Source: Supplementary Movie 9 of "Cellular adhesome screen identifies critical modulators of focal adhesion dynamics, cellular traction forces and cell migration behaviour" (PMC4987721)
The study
The authors use siRNA to knock down adhesion- and cytoskeleton-related genes in MCF7 human breast cancer cells, and test what this does to focal adhesions, cell migration and the forces cells apply to their substrate.

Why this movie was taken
It belongs to a set of traction force movies, one mock control and four knockdowns; by the supplement's order this is the RAC2 knockdown. The cells are MCF7-IGF1R (overexpressing the IGF1 receptor), serum-starved, then stimulated with IGF1 (100 ng/ml) and filmed by confocal microscopy. They sit on fibronectin-stamped elastic pillars (2 µm wide, 4 µm centre to centre). mCherry-LifeAct marks actin (apparently the red signal); the regular dots are the pillars, located from Alexa647-labelled fibronectin. White arrows give size and direction of the force calculated from each pillar's bending, with about 2 nN precision. Single panel; one frame every 5 min, printed clock 0 to 395 min. Scale bar 10 µm; key arrow 20 nN.

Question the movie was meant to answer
How do cell shape, actin and pillar forces behave over time after IGF1 when RAC2 is knocked down?

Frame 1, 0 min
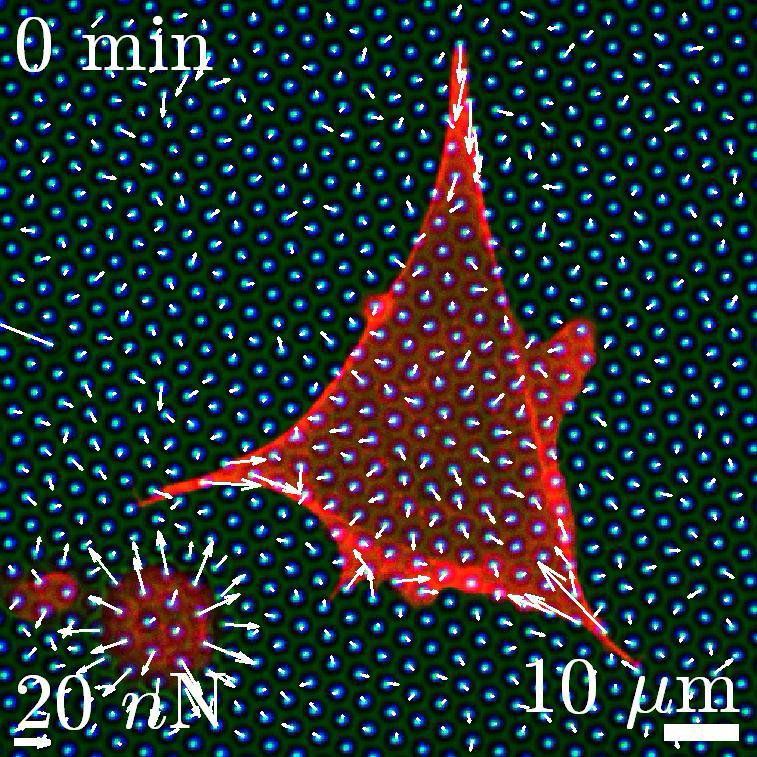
This MCF7 cell pulls on its substrate through integrin adhesions to fibronectin on the pillar tops. Myosin II tensions actin bundles that end at these adhesions, and each pillar bends like a spring, reporting the local force. In many cells, IGF1 acts through IGF1R and PI3K to activate Rac-family GTPases, which drive branched actin assembly and lamellipodia, while Rho-driven contractility opposes spreading. In ordinary MCF7 cells, however, one study found that IGF-I neither activated Rac1 nor induced lamellipodia (PMC3180068); this line overexpresses IGF1R and may respond differently. RAC2 is best known from blood cells. The experiment asks whether its depletion here alters protrusion, adhesion or pulling after IGF1, although one cell without its control cannot settle that.

At the start the cell is spread, but tensed between a few anchors. Three drawn-out corners carry the largest forces, directed inward and often exceeding the 20 nN key, while pillars under the cell body show small, disordered deflections like those on bare substrate. LifeAct marks actin concentrated along inward-curving edges, as expected for contractile cables strung between adhesions. A blunt lobe on one flank and actin-rich patches along the base are probably local protrusions, so there is no single broad leading edge yet. Beside it, a rounded cell or fragment is ringed by outward arrows, the opposite of contractile pulling; it may be pushing pillars aside or distorting their image.

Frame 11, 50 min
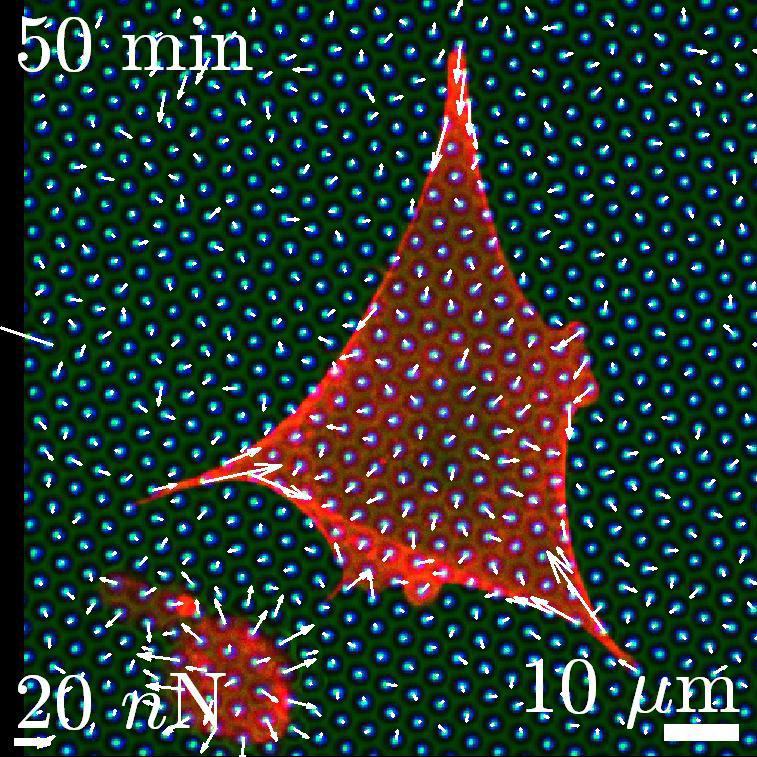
The cell holds its three anchors while retensioning one of them and remodelling the edge between them. The same corners stay attached for 50 minutes and their pillars remain bent inward. Pull at the lower corner stays near 50 nN, but the strongest pull at the side corner grows within about 20 minutes from roughly 30 to 45 nN. Myosin tension there has probably risen, or been gathered onto one adhesion. On the flank, the early lobe has been absorbed into the cell body. The straight actin cable that ran inside it is no longer distinct, and the boundary now bulges out and curves from the lobe to the lower corner. Inward pull of up to about 20 nN at this bulge suggests a fourth anchor is forming. Small actin-rich bumps there and along the base change shape repeatedly without becoming a broad lamellipodium; they could be ruffles or blebs. IGF1 has therefore not visibly polarised this cell so far, but that cannot be assigned to RAC2 loss.

The rounded neighbour shifts and changes shape, and its outward arrows travel with it while vacated pillars recover. That fits a loosely attached cell, with pushing or optical distortion still possible.

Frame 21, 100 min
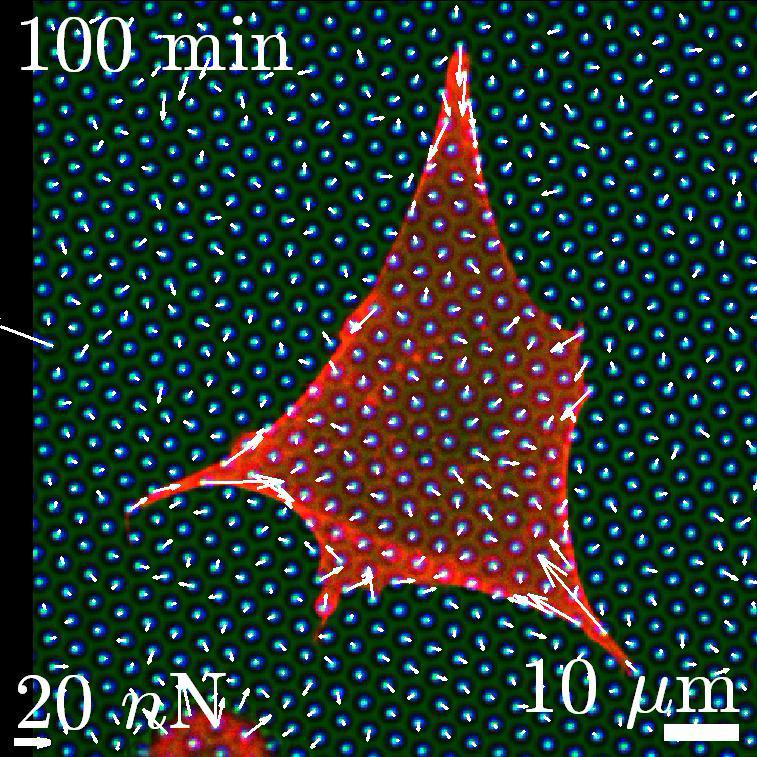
The cell is adding small attachments between its main anchors without giving up its overall tension pattern. On the flank, the rounded bumps flatten within about 10 minutes into an angular edge, and its pillars now bend inward more clearly. This strengthens the case for a fourth anchor, where new adhesions have probably coupled to contractile actin.

Along the base, a protrusion repeatedly swells into actin-rich lobes, shrinks to a thin spike by 75 min, swells again, and ends as a longer, beaded process. Nearby pillars stay pulled inward throughout, so a small adhesion probably persists while the membrane beyond it fails to spread stably. Blebbing or ruffling could each explain these cycles.

The three original corners hold with similar forces, though the strongest pull at the side corner rotates slightly toward the base, suggesting redistributed tension. The neighbour moves mostly out of view and the pillars it vacates recover, so their deflections depended on its presence.

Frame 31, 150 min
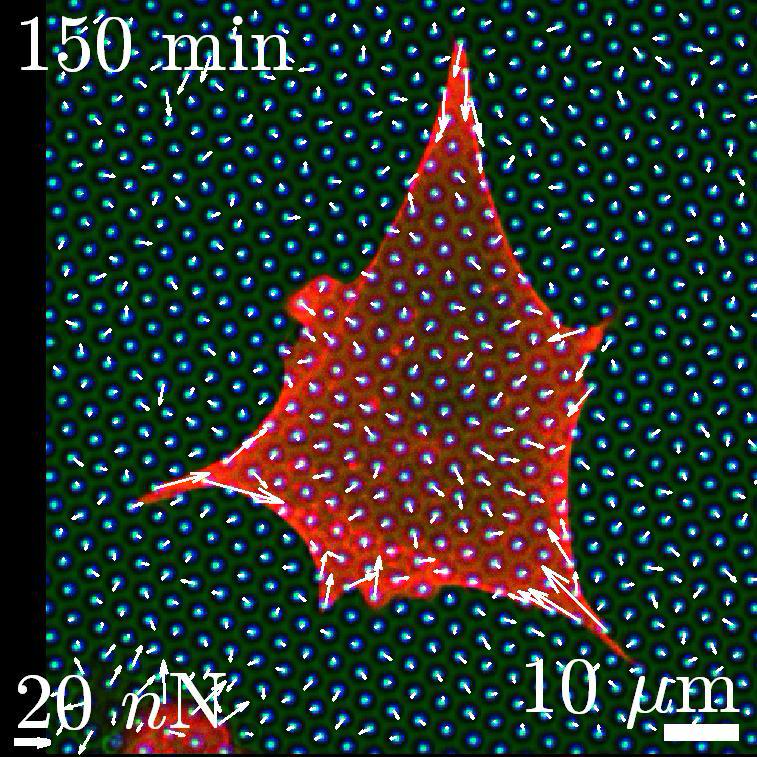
The cell now pushes out along a side that had been held by a contractile edge, while its main anchors keep pulling. The taut border between the apex and the side corner grows an actin-rich lobe by 110 min. The lobe partly collapses by 125 min, re-extends as a thin hooked process by 135 min and swells again by 150 min. An actin cable remains visible behind it for much of this time, so membrane probably advances past the cable without dismantling it. Pillars beneath the lobe bend only weakly, suggesting immature adhesions. The edge below it does move outward by several micrometres, so this is more than flicker, and protrusion clearly persists under these knockdown conditions.

The flank anchor sends out a curved spike near 140 min, then shortens it to an actin-rich stub while its pillars stay pulled inward. The basal process withdraws early to a blunt corner, yet its pillars remain strongly bent, supporting persistent adhesion there. Pull at the side corner stays rotated toward the base. Blebbing or ruffling remains unresolved at 5-minute sampling.

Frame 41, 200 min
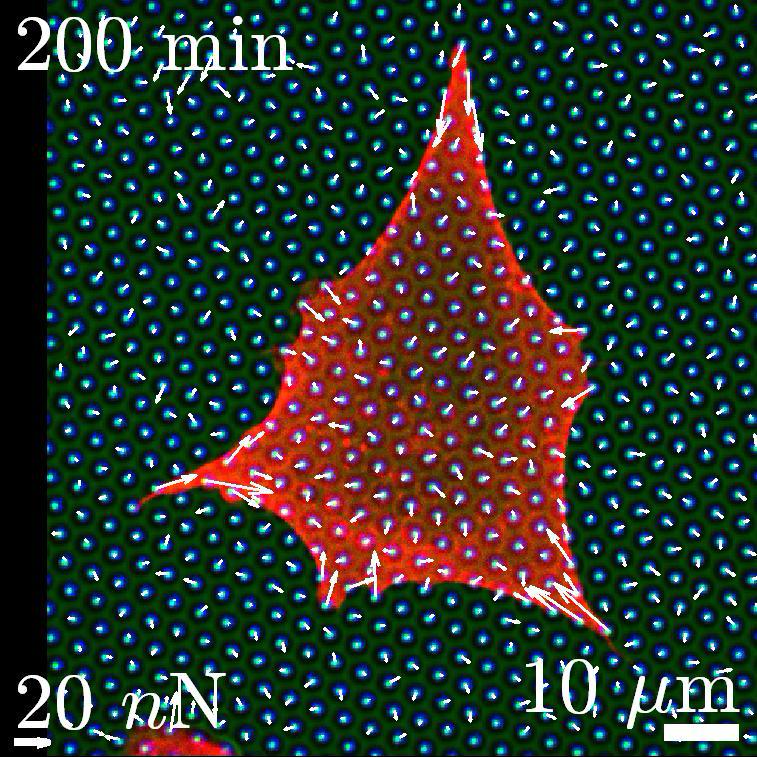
The cell is turning its newest protrusion site into a load-bearing anchor, although the membrane there never spreads stably and total cell area does not grow. The lobe between apex and side corner collapses by 160 min, swells again by 165 min, flattens by 175 min, rounds up once more at 185–190 min and ends as a small angular corner. Through most of these cycles its pillars bend inward, more clearly than at 150 min. Adhesions there have probably matured and coupled to myosin-tensioned actin, while the membrane beyond them comes and goes independently.

The flank behaves similarly: its stub retracts by 160 min and a rounded, actin-rich lobe appears at 190 min and is gone by 200 min, yet its pillars stay pulled inward. The rounded shape suits blebbing. In other cells, though, a bleb expands in 10–30 s and retracts in 1–2 min (PMC4632591), so a lobe present in two successive frames would need slow or repeated blebs, and ruffles remain possible.

Basal lobes also subside, leaving a smoother concave edge. The apex holds, but the lower corner starts to let go: its outermost tail thins to a faint thread and its peak pull eases from about 50 to 40 nN, while the side corner's falls from about 47 to just under 40 nN. No front or rear has emerged. Pillars near the receding neighbour recover again.

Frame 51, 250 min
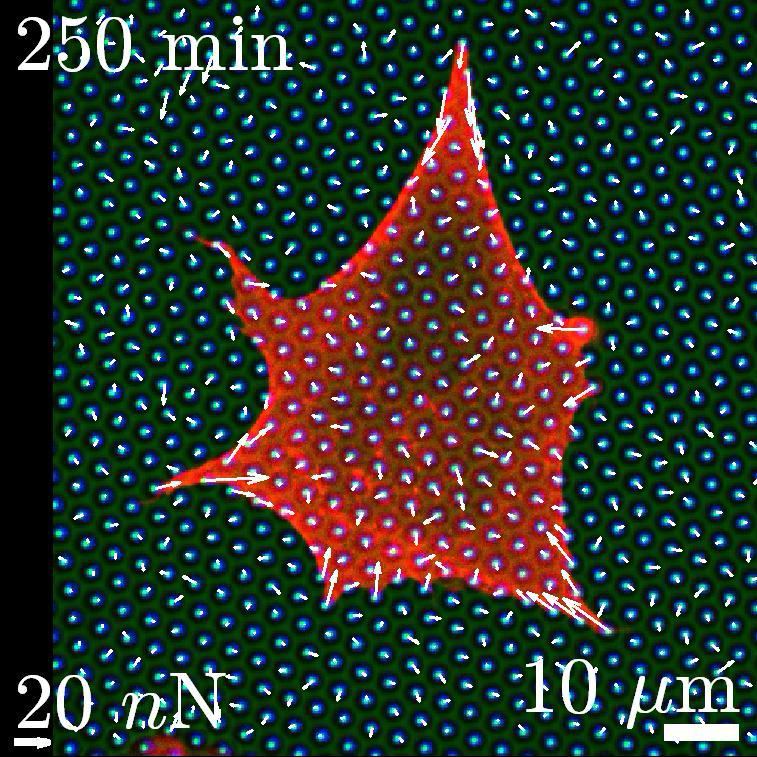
The cell is moving its newest anchor outward, its most sustained extension so far. Between apex and side corner, small bumps remain until 225 min. An actin-rich arm then emerges by 235 min, bends toward the apex by 240 min and tapers to a thin tip by 250 min, more than 10 µm beyond the old corner. Actin polymerisation and new integrin contacts on fibronectin probably drive and stabilise it, since a bleb alone would be unlikely to leave this shape.

Load follows the advance. Pillars at the old corner stay strongly bent through 235 min, then largely relax, while pillars beneath the arm begin bending inward, still weakly. The old adhesions have probably released or lost tension as younger ones engage. Borders beside the arm become smooth, inward-curving arcs, consistent with contractile edges re-forming between anchors.

On the flank, a rounded actin-rich lobe reappears and inward pull there rises modestly. Basal lobes still come and go over loaded pillars. All three main corners stay attached, but the lower one keeps unloading, to a peak of roughly 30–35 nN, so the cell reaches out on one side as an older anchor weakens, without translocating.

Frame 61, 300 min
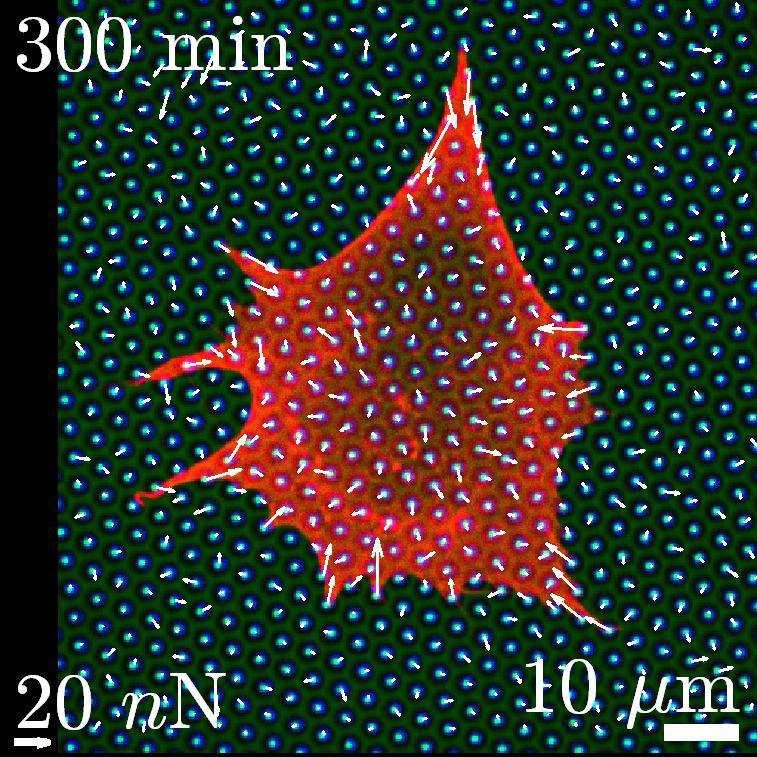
The cell adds a second arm beside the one built by 250 min, dividing its contractile load among more anchors. The first arm shortens slightly and thickens, and inward pull beneath it rises to roughly 20 nN, supporting the idea that its young adhesions are maturing. On the concave border below, an actin-rich lobe swells by 260–265 min and collapses by 275 min. A filopodium-like process, faint at 265 min, outlasts it and thickens into a roughly 13 µm arm by 300 min. It probably found fibronectin contacts and filled with actin and cytoplasm; its reach well beyond the lobe argues against a simple retraction fibre.

Pillars at the new arm's base bend along the re-formed arc, consistent with actin cable tension, while those beneath the arm pull inward modestly. Two older anchors unload as this happens. The side corner's peak force drops by 260 min and stays lower, and the lower corner's falls from about 30 to just over 20 nN, perhaps through load sharing. The flank lobe gives way to several small, inward-pulling points, while one basal pillar bends harder and passes 30 nN. The apex still pulls strongly, and extension still brings no translocation.

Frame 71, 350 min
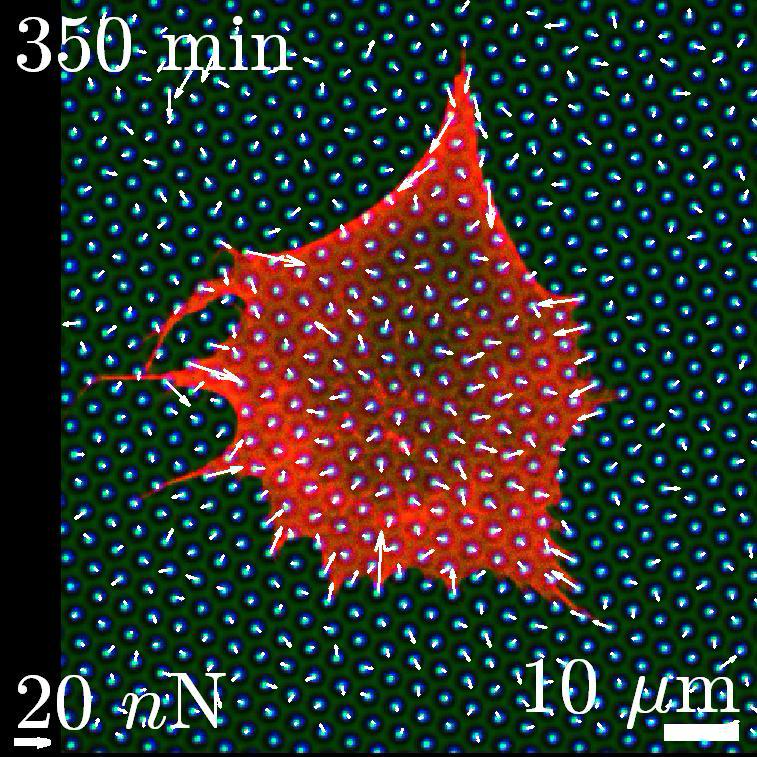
The cell shifts load onto its two younger arms while its older anchors thin, so the anchors are turning over gradually rather than one leading edge forming. The second arm shortens by 310–315 min, but pull at its base rises to about 30 nN and stays high. The first arm's peak force climbs from about 20 to nearly 40 nN by 330–340 min, then eases a little. Their adhesions have probably strengthened and coupled to myosin-tensioned actin. The first arm also sprouts a thin hooked process that, by 350 min, arches toward a new thread from the second; they meet or cross in projection.

At the apex, most actin and cytoplasm recede a few micrometres, leaving a thread. Pull near the tip falls from about 27 to 15 nN, and the larger forces move down the borders. The lower corner, already weakened, thins to a thread over pillars pulling below 20 nN, which suggests its outer adhesions are letting go. The side corner narrows to a thread but still pulls at its base.

Flank and basal lobes again come and go within minutes, while pillars there stay bent inward, so protrusion and anchorage remain largely uncoupled.

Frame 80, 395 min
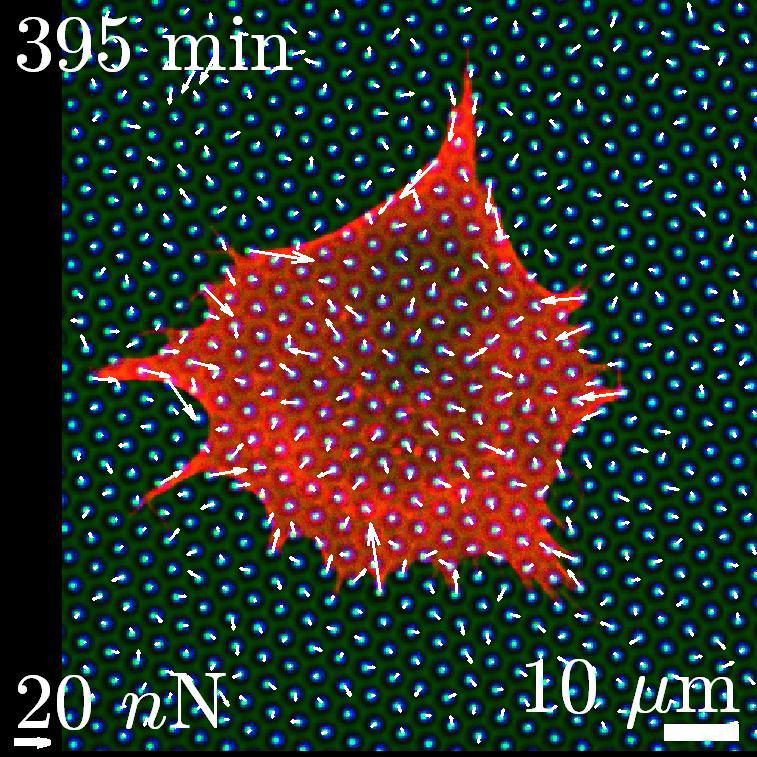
The cell converts the space between its two younger arms into spread cell body, consolidating a border it had already staked out. The hooked process and the second arm enclose a gap that shrinks from about 55 µm² at 350 min to under 20 µm² at 360 min and is closed by about 375 min. Lateral actin-driven spreading between anchored processes probably closed it, though contraction of the rim could have helped. Net area rises by only about 2%, so this is a local infill rather than a burst of spreading. The filled edge ends in small points, and its pillars bend inward, so new adhesions probably bear load. The second arm's outer thread thickens by 390 min as peak pull shifts to the pillar beside it.

The side corner also refills from thread to thick process, so its earlier thinning was not permanent release. A rounded flank lobe at 355 min subsides, swells again at 365 min and collapses by 370 min into a spike that later pulls above 20 nN. A spherical basal bulge at 380 min, followed by another further along at 385 min, both gone by 390 min, strongly suggests blebbing.

The apex narrows further and the lower corner's tip retracts. Area thus shifts modestly toward the arms, without clear migration; attributing this to RAC2 loss still needs the control.

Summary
The cell pulls inward on fibronectin pillars through integrin adhesions, with tension probably supplied by myosin II acting on actin, while actin assembly and probably blebbing push the membrane outward. At 0 min, three drawn-out corners carry most of the load, joined by inward-curving actin-rich edges. By 100 min the flank bears inward force as a fourth anchor, while lobes there and along the base swell and collapse within minutes. From about 110 min the border between apex and side corner protrudes, and it bears load by 200 min. It extends one arm by 250 min and a second by 300 min. Pillars near both become strongly bent, so their young adhesions probably mature. Between about 345 and 375 min the cell fills the gap between the arms. Meanwhile the lower corner unloads steadily, from about 50 nN at 150 min to about 20 nN by 300 min, and the apex tip follows after 300 min. By 395 min the triangle has become a broader, many-pointed cell with about 40% more area, over half of that gained by 150 min. The cell body shifts by only about 8 µm toward the arms, without clear migration.

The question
This movie answers partly. In this cell, presumably RAC2-depleted, contractility and protrusion both persist after IGF1. The shape goes from few-cornered and concave (0, 100 min) to multi-anchored and better spread (300, 395 min). LifeAct marks strong edge cables early; later the actin-rich margin is broader, with many small points. Forces stay inward and peripheral, but are shared: pillars above 30 nN fall from roughly 13–16 to about 5, while moderately bent ones become more numerous. Individual peaks still exceed 30 nN at 395 min. No stable broad lamellipodium or front–rear polarity appears, but ordinary MCF7 cells were also reported to make no lamellipodia after IGF-I (PMC3180068). The mock-control cell of the companion movie likewise swells and withdraws actin-rich lobes, roughly doubles its area and ends many-pointed with inward edge forces. None of these behaviours therefore needs RAC2 loss. With one cell per condition, no pre-stimulus period and no knockdown measurement here, the movie cannot show what RAC2 loss, or even IGF1, changes.

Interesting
First, one basal pillar ends up bent about twice as far, from under 20 nN at 100 min to nearly 40 nN at 395 min, while membrane beyond it comes and goes. The rise is not steady: it reaches about 25 nN by 150 min, sags near 20 nN around 230–250 min, and passes 30 nN by about 300 min. A single adhesion may be reinforcing over hours. The rise is fairly certain, the mechanism is not. Imaging paxillin or vinculin with pillar force, then inhibiting ROCK, would test it.

Second, rounded lobes collapse within minutes over pillars that remain loaded, so protrusion and anchorage seem separable. Blebbing is likely for the spherical basal bulge near 380 min, less certain elsewhere. Filming every few seconds with membrane and actin markers would show whether membrane detaches before actin refills it.

Third, the cell extends thin arms, loads them, then fills between them. This could be an alternative to broad lamellipodial advance, although the final infill adds little: most spreading came earlier, when lobed borders bulged outward. The sequence is clear, but happened once, and pillar spacing may favour it. Comparing control and RAC2-depleted cells on pillars and flat gels, with Arp2/3 or formin inhibition, would test this.

